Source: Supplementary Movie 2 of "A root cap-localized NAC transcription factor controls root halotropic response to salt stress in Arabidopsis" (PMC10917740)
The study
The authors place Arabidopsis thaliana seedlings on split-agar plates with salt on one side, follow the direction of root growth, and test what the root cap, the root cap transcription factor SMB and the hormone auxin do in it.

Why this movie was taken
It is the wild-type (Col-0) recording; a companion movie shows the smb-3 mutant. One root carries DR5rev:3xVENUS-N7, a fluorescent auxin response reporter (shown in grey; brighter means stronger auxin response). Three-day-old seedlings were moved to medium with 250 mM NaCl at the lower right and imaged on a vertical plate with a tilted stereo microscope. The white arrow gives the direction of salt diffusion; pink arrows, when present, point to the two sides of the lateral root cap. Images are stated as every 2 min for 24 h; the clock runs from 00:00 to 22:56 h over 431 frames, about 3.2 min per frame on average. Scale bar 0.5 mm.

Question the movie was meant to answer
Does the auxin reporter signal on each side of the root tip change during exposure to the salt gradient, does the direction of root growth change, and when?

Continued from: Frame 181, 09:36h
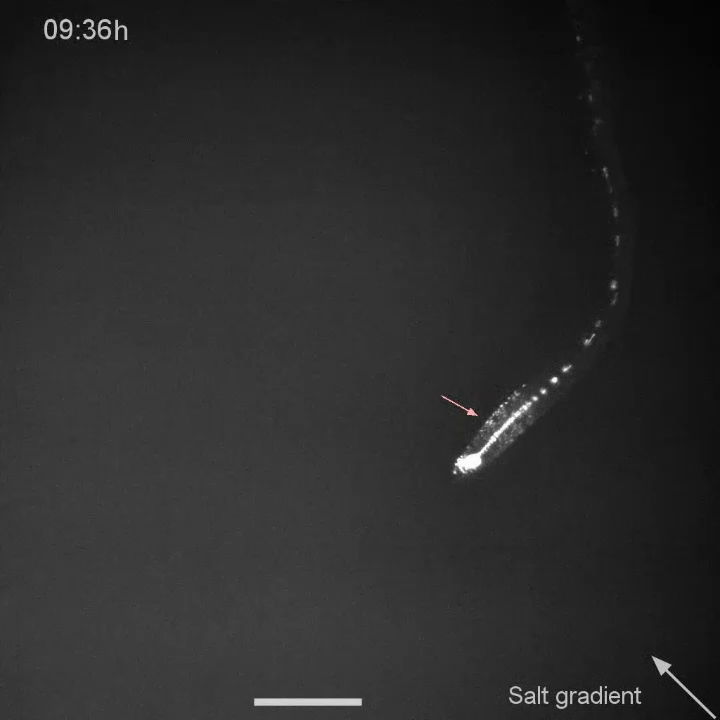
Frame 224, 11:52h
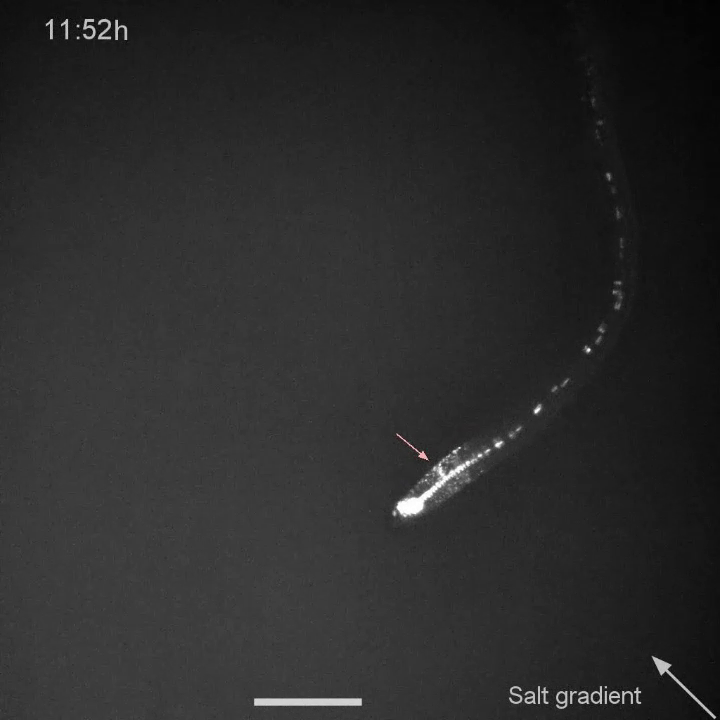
The root is close to settling on a sideways course, its turn away from the salt slowing from about 6° to roughly 2–4° per hour. The auxin maximum has travelled at a near-constant angle of about 53° past vertical, advancing some 350 µm in 136 minutes, a steady 155 µm per hour. The central file was straight in the tip but now bows: about 60° past vertical roughly 400 µm behind the maximum, but only about 50° at the tip. Gravity may be pulling the youngest part back down against salt avoidance, though rolling of the root could also bow the file.

Auxin response has intensified locally on the inner flank. From about 10:46 a bright oblique cluster of nuclei built up about 200 µm behind the maximum, keeping that distance, while the salt-facing flank stayed diffuse. This argues against the fading response considered earlier, although rolling could add to its brightness. A central nucleus once 545 µm behind the maximum now lies about 740 µm back, so cells between are still elongating.

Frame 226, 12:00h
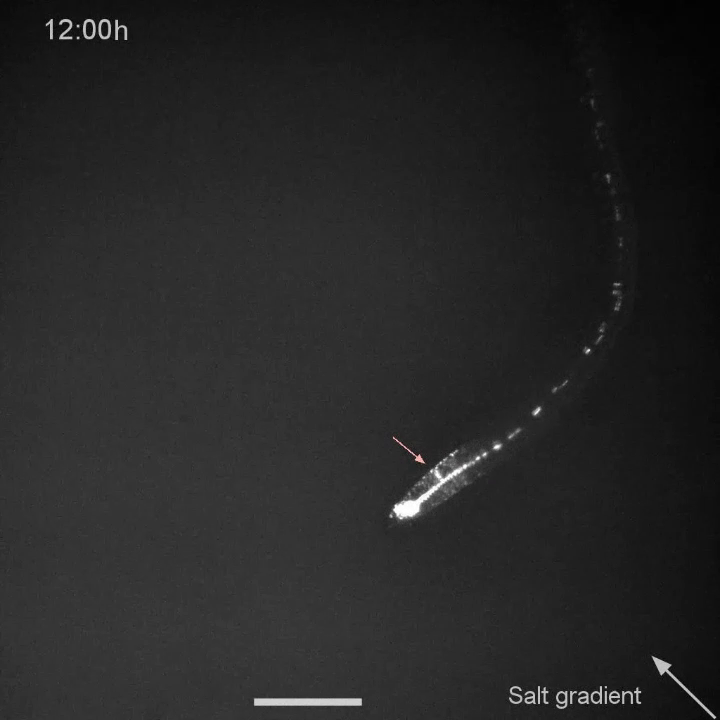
The root keeps growing sideways, away from the salt, and eight minutes are too short to show whether its turn is still slowing. The DR5 maximum advanced roughly 20 µm, consistent with the earlier 155 µm per hour, so cells are still elongating under salt exposure. Central nuclei about 500 µm behind it moved nearly as far, those near 740 µm perhaps half as far, and those around 1,100 µm hardly at all. This suggests that most elongation lies between the first and last of these, although the steps are near measurement error.

Auxin response remains stronger on the inner flank, where the lateral root cap nuclei stay discrete while the salt-facing flank is diffuse. The oblique nuclear cluster moved forward with the tip, so its signal belongs to cells carried along with it. It looks narrower than before, but nuclear VENUS should not fade in minutes, making slight focus change or rolling likelier than falling auxin response.

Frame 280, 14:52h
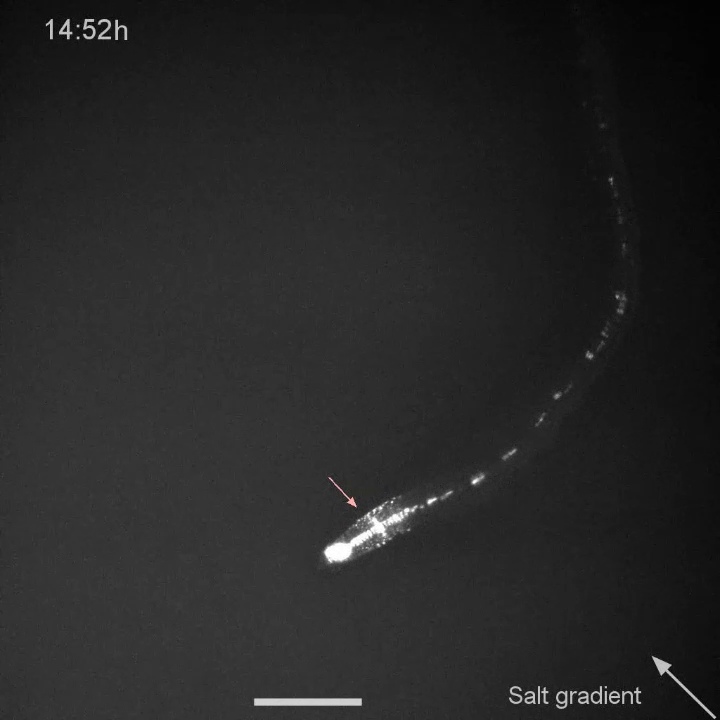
The root is still turning slowly away from the salt: its tip axis has swung from about 50° to nearly 60° past vertical, roughly 3° per hour. This weakens my guess that gravity was pulling the youngest part back down, as does the partial straightening of the bowed central file. The DR5 maximum advanced about 385 µm in 172 minutes, near 135 µm per hour and slightly slower than before. A central nucleus once about 500 µm behind it now lies near 735 µm back, so cells between are still elongating.

The auxin asymmetry has weakened, from about 1.6-fold to 1.3-fold. From about 13:26, discrete nuclei emerged on the salt-facing flank, and the inner flank kept its signal, so the change comes from a gain on the salt side. That flank is now the lower side, where gravitropism would predict more auxin response, yet the tip has not turned downward. The oblique cluster kept its distance of about 220–230 µm behind the maximum but now spans the central file, and that file looks wider; rolling could explain both, and could have brought some of the salt-side nuclei into view. The DR5 maximum itself has kept enlarging, so auxin response is probably also rising at the tip, although the signal is saturated there.

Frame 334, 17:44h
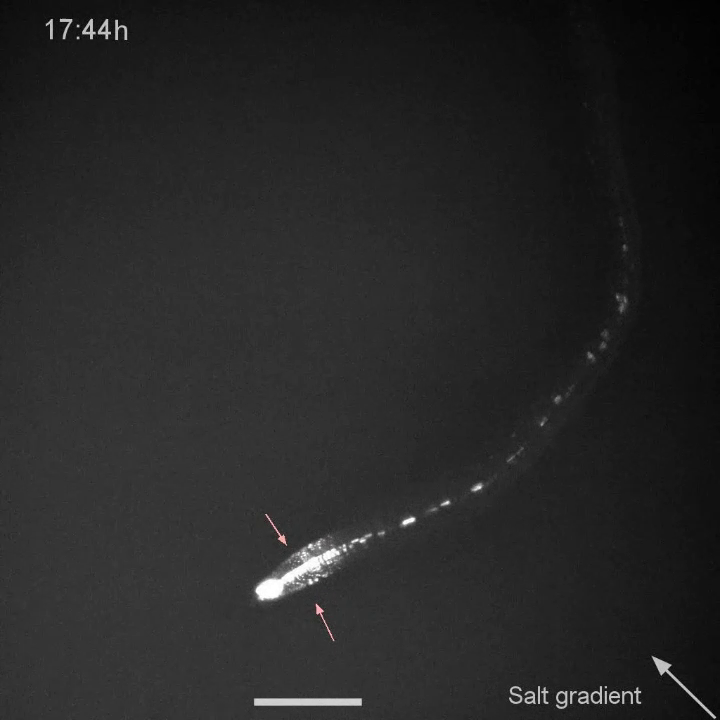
The root has stopped turning appreciably and is holding a course about 60° past vertical. The DR5 maximum advanced about 355 µm in 172 minutes, a steady 125 µm per hour. Growth has slowed only slightly, so salt exposure is not preventing elongation. A central nucleus about 495 µm behind the maximum now lies near 710 µm back, while one that began around 730 µm back barely moved forward; cells ahead of the latter produce nearly all the growth.

Auxin response in the lateral root cap has become nearly balanced overall. Salt-facing nuclei are clearly visible, marked by the second pink arrow from 16:18, and the inner flank keeps its nuclei. The balance differs along the cap: the salt-facing flank now leads nearest the tip, while the inner flank still leads farther shootward. Persistence on both flanks supports a real rise on the salt side, although the oblique cluster's merging into the central file still permits some rolling. Balanced response fits straight growth. Salt avoidance and gravity may be offsetting each other, since the tip shows no clear return downward.

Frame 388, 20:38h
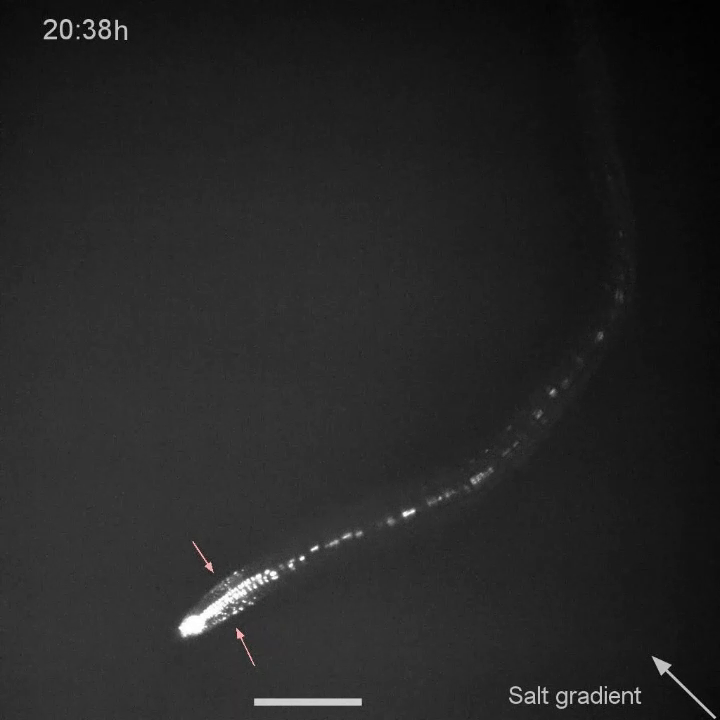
The root is beginning to curve back downward while still heading away from the salt. Over the first half of the interval the DR5 maximum travelled about 68° past vertical, over the second half about 60°. The tip axis has fallen from about 60° to 55–57°, leaving the file behind it slightly arched. The change is small, but it fits gravity regaining influence as salt avoidance weakens.

Auxin response now favours the lower, salt-facing flank: lateral root cap nuclei there are discrete and bright, while those on the upper flank have dimmed gradually, most clearly after 19:12. That reverses the earlier asymmetry and would restrain elongation below. Rolling could contribute, since the central file now resolves into parallel rows.

Growth continues at about 135 µm per hour. A bright central nucleus about 715 µm behind the maximum barely advanced and now lies roughly 1,130 µm back, so cells ahead of it produced nearly all the growth.

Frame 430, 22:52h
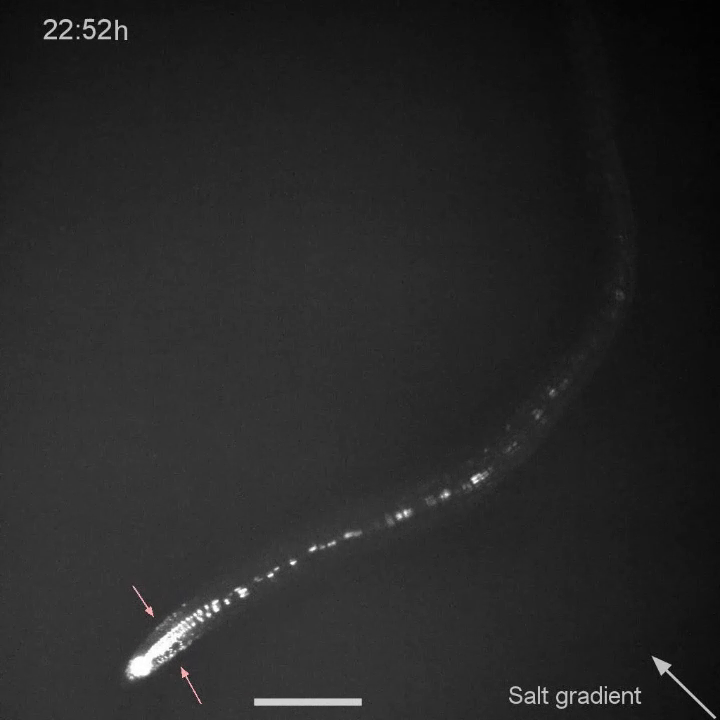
The root is bending back toward gravity while still growing away from the salt. Its tip axis has fallen from about 55–57° to 47–50° past vertical, and the DR5 maximum travelled at about 54°, then 51°. This steady return supports gravitropism regaining influence as salt avoidance weakens, though the tip remains far from vertical at the end of this interval.

Auxin response fits that reading. The lower, salt-facing flank of the lateral root cap keeps about one and a half times the DR5 signal of the upper flank throughout. The upper flank has gone on fading slowly, leaving a few faint nuclei, and the lower flank has dimmed slightly too, losing its most shootward nuclei late in the interval. The lower bias is therefore sustained, as restraint of elongation on that side would require. Mild rolling or focus change could still account for part of it.

The maximum advanced about 305 µm in 134 minutes, a steady 135 µm per hour. A central nucleus about 675 µm behind it barely moved and now lies near 980 µm back, so cells ahead of it provide nearly all the elongation.

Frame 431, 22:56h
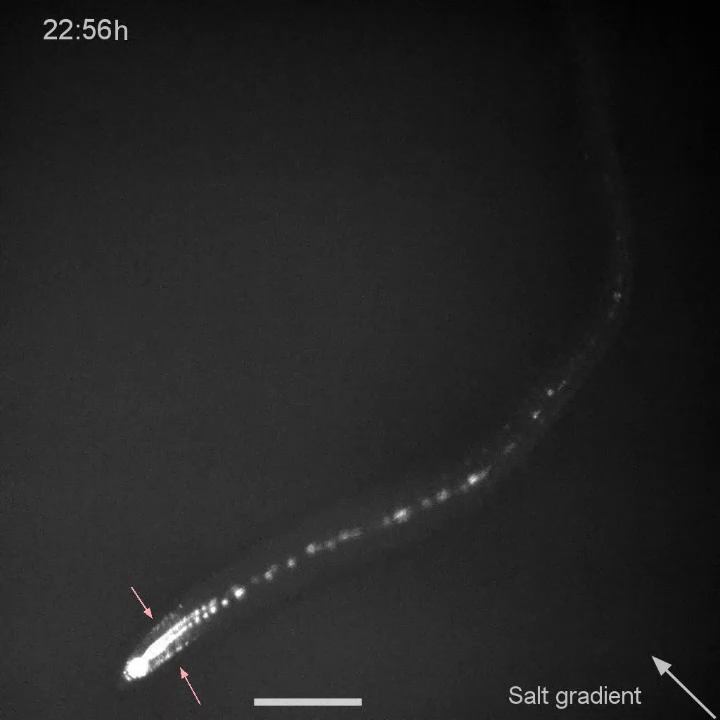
The root ends the recording still growing away from the salt on its slow downward return, and four minutes add no resolvable turning. The DR5 maximum stepped about 10 µm, close to what 135 µm per hour predicts, but central nuclei some 700 µm behind it, which should have almost stopped advancing, shifted sideways just as far, so the organ probably moved slightly and this step cannot measure growth. Nuclei remain on both flanks of the lateral root cap. Those on the lower flank look fewer and the central file narrower, while older nuclei blurred at the same time, so focus explains this better than VENUS loss.

Across the movie, the root left its lean toward the salt from about 02:30 and was past vertical by 05:44. Auxin response began shifting toward the far flank over the same first hour and became stronger there from about 04:15; balanced response accompanied straight growth before the lower-flank bias and return. That sequence supports auxin-guided steering, but the reporter lag and possible rolling leave causality unproven.

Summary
The root tip steers by making cells on its two flanks elongate unequally. From other work, auxin passes from the tip back through the lateral root cap and epidermis and restrains elongation on the richer flank. Here the root first grew down with a lean toward the salt of up to about 10°, and DR5 response was about 1.6 times stronger on the salt-facing flank. Growth sped up from about 50 to 180 µm per hour by 02:24. From about 02:30 the path swung away from the salt while the far flank gained signal; that flank overtook the other near 04:15, and by 05:44 the tip had passed vertical. The turn steepened to about 25° at 06:46, 45° at 09:28 and nearly 60° by 14:52. Growth peaked near 240 µm per hour, then settled near 130 without stopping. By 17:44 cap response was nearly balanced and the root grew straight. Response then favoured the lower, salt-facing flank, mainly because the upper flank dimmed, while the tip curved partway back, to 47–50°. This probably reflects gravity regaining influence as avoidance weakened, as other work infers from roots whose angle declines between 24 and 48 h (PMC5047658).

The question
The movie answers partly. The direction change is clear: the root begins to turn at about 02:30, grows unmistakably away from the salt by 05:44, holds a course near 60° by 17:44, and partly returns by 22:56. Reporter signal also changes: stronger on the salt-facing flank until about 02:30; shifting from then to parity near 04:00; stronger on the far flank from about 04:15, with the largest difference, about 1.7-fold, near 07:00; nearly balanced around 17:00–18:20; and biased to the lower flank from about 19:00. Salt-facing nuclei had begun to reappear at 13:26. The sizes are less certain than the order, because focus and root rolling affect flank visibility. In the paper's companion recordings, three other wild-type roots also bent away within about eight hours while three *smb-3* roots turned much less, and the *smb-3* reporter root stayed within roughly 10° of vertical with nearly equal flanks. That makes chance wandering unlikely, but without a salt-free control it does not prove that auxin caused the turn.

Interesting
First, the DR5 shift and the path change began together, at about 02:30, but the far flank overtook only some 1.5 hours later, when the tip was already turning. The change in balance, more than which side is richer, may matter for bending; alternatively reporter lag hides an earlier reversal of auxin itself. The order is moderately certain, its cause is not. A faster auxin sensor such as R2D2, imaged alongside local elongation, would test it.

Second, the flank bias reversed as the root curved down. Gravitropic auxin redistribution may replace salt avoidance; confidence is moderate to low because of rolling. Rotating the plate during salt exposure, or repeating this in starchless *pgm* mutants, would separate the cues.

Third, the DR5 maximum and the central file behind it became larger and brighter until about 17:44, while flank nuclei reached only about 350 µm shootward of the maximum at the end, against roughly 500 µm initially. Auxin response in the tip and vasculature may rise while the meristem and its lateral cap shorten under salt. The *smb-3* root's central file also brightened, without avoidance, but its maximum enlarged far less; the central rise is therefore probably not specific to turning. Confidence is low, since focus and saturation contribute. Confocal stacks with a constitutive nuclear marker and salt-free controls would test it.

